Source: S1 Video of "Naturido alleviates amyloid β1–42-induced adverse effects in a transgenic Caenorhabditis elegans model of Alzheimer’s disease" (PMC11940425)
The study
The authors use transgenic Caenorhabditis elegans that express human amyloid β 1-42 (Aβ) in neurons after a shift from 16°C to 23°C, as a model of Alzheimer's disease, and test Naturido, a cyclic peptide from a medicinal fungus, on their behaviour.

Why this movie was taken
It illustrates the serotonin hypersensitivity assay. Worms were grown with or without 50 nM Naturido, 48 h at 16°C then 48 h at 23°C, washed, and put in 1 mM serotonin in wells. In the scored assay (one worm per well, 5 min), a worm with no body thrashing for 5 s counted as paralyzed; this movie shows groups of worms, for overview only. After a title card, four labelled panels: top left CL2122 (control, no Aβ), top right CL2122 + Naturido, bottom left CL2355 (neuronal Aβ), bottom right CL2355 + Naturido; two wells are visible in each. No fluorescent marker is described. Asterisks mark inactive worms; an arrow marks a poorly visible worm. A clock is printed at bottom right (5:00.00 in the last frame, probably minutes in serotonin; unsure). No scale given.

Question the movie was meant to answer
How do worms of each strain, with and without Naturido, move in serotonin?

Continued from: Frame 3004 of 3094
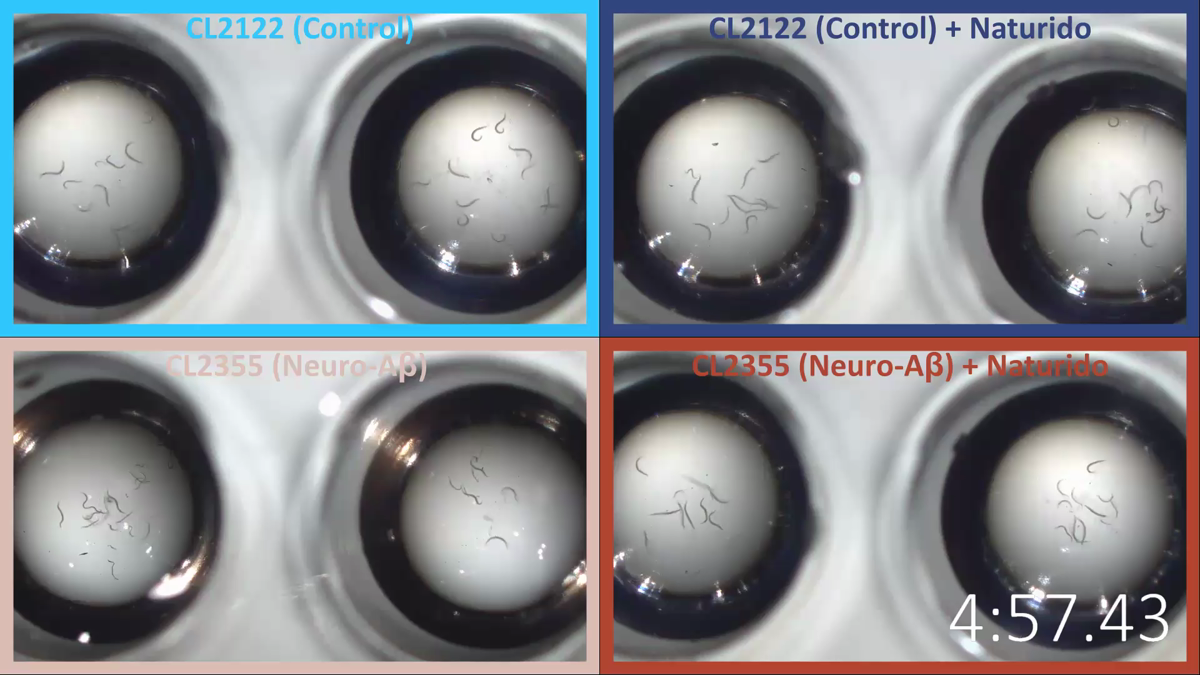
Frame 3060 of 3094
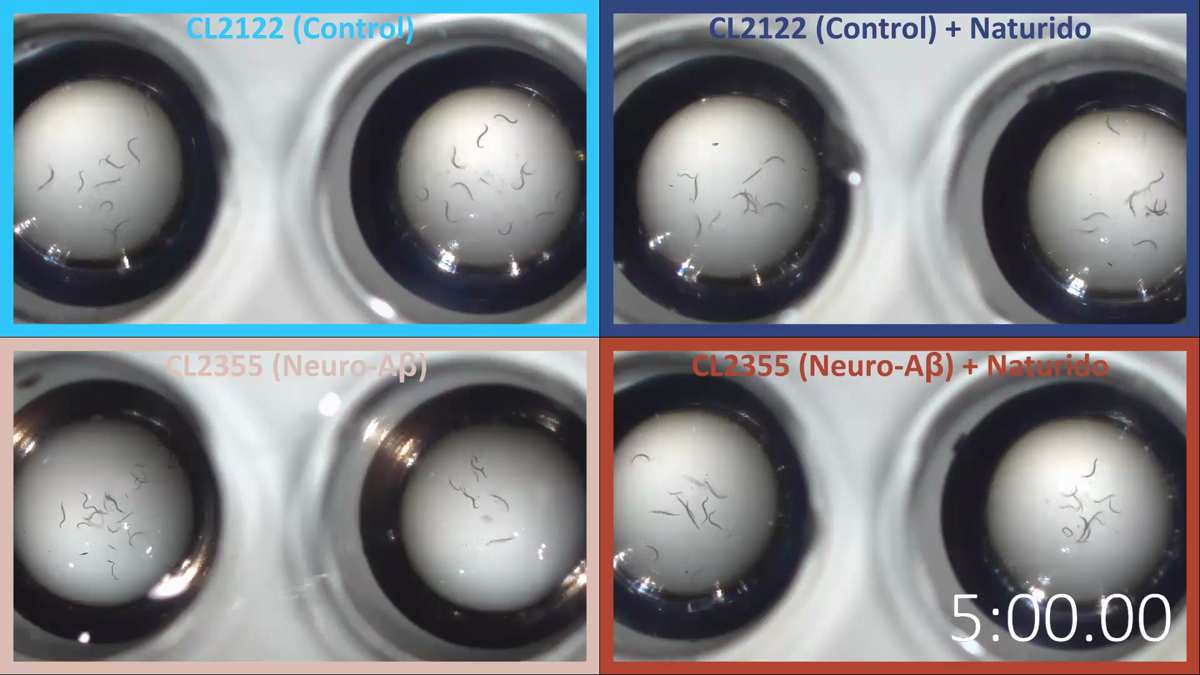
By five minutes, serotonin has split the untreated Aβ worms into paused and active animals, while most Naturido-treated Aβ circuits still alternate. In the treated second well, the uppermost worm holds its hook for well under a second, opens into a shallow wave, then an arc, and ends curved into a J. This supports reading its earlier hold as a brief pause. A worm below curls into a small loop, and its neighbours re-form their bends at nearly every sample. The crossed pair in the first treated well is still unchanged, about 26 s after it settled.

In the first untreated well, the S-shaped worm has now kept its pose for over a minute, while others in the group shift. In the second, the top worms barely change, but the lowest goes from arched to nearly straight. CL2122 worms keep reshaping in both conditions. Over the last 20 s, the share of worm outline that stays put for 5 s averages 53% and 31% in the two untreated Aβ wells, 20% and 1% in the treated Aβ wells, and at most 10% in any control well.

Across both recordings, Aβ probably lowers the serotonin dose needed to silence a circuit, and Naturido probably offsets this in part. Whether it acts on Aβ, synapses, serotonin signalling, baseline vigour or general health cannot be seen here, and only the single-worm assay can measure the effect.

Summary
Worms swim because motor neurons contract dorsal and ventral body-wall muscle in turn. From other work, excess serotonin quiets this circuit, partly through MOD-1 and SER-4 (PMC7252333, PMC9471462), and neuronal Aβ makes worms more sensitive to it (PMC7773457).

In the first recording, with one visible worm per well, CL2122 animals kept bending to 5:00 with or without Naturido, except one treated worm lost at the well edge. One untreated CL2355 worm stayed marked inactive throughout, slowly relaxing from an S into a curve; the other paused and restarted several times and ended still from about 4:48. One Naturido-treated CL2355 worm stayed curled until about 1:06, then opened and swam across its well; the other bent throughout.

In the second recording, with groups and no inactive marks, CL2122 worms reshaped throughout and had spread apart by 0:25. Untreated CL2355 worms split: one held an arch from about 0:36 to 3:27 and another an S from about 3:38 to 5:00, while some neighbours bent. Naturido-treated CL2355 worms mostly kept bending but dispersed slowly, and a crossed pair stayed still for the last 26 s.

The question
The movie answers this partly. CL2122 worms keep thrashing in serotonin, and Naturido does not visibly change that (frames 428, 1751, 2437, 3060). Untreated CL2355 worms move least: some stop for longer than 5 s while others still bend (frames 1408, 1534, 2997, 3060). Naturido-treated CL2355 worms lie between: early in the second recording they change shape more slowly than controls but much faster than untreated Aβ worms (frame 2024). In the last 20 s the share of outline still for 5 s is 20% and 1% in their two wells, against 53% and 31% untreated and at most 10% in controls (frame 3060).

This pattern fits Naturido partly easing Aβ-linked hypersensitivity. It cannot show how large the effect is: worms are few or overlapping, much playback is tenfold, and no pre-serotonin baseline is shown. The baseline matters. In the paper's locomotion movie, where single worms crawl on a surface and no serotonin is labelled, the printed 10 s counts are 6-8 for CL2122, 7-9 with Naturido, 1-5 for CL2355 and 5-7 with Naturido. Some of the stillness here could therefore be weak drive that serotonin did not cause.

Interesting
1. Stillness can reverse in serotonin. A treated Aβ worm went from a minute-long curl to swimming, and an untreated one paused and restarted. The circuit may hover near a threshold, so one 5 s pause may overstate paralysis. In other work, wild-type worms quieted by 1 mM serotonin regained most of their motility within an hour in the drug (PMC9471462). Fairly confident, from two clear animals. Test: track single worms for longer, record motor-neuron calcium, and wash out serotonin.

2. Aβ worms in one well divide into long-paused and active animals, and Naturido seems to lower the paused share without abolishing it. Aβ load, drug sensitivity or prior health could differ between individuals. Confident of the split, unsure of the cause. Test: score each worm before serotonin, then measure its Aβ, and repeat in *mod-1* and *ser-4* mutants.

3. Several untreated Aβ worms hold S-shapes and shallow waves, whereas controls show deep C-bends (frames 1709, 2437). In other work, C-shapes mark swimming and S-shapes crawling, and dopamine promotes crawling (PMC3969370). Aβ might disturb gait selection, or paused muscle might simply relax into waves. The second is favoured here, because one marked S-shaped worm straightened slowly and never alternated. Low confidence. Test: measure body curvature at high frame rate with and without serotonin, and in dopamine-deficient *cat-2* worms.

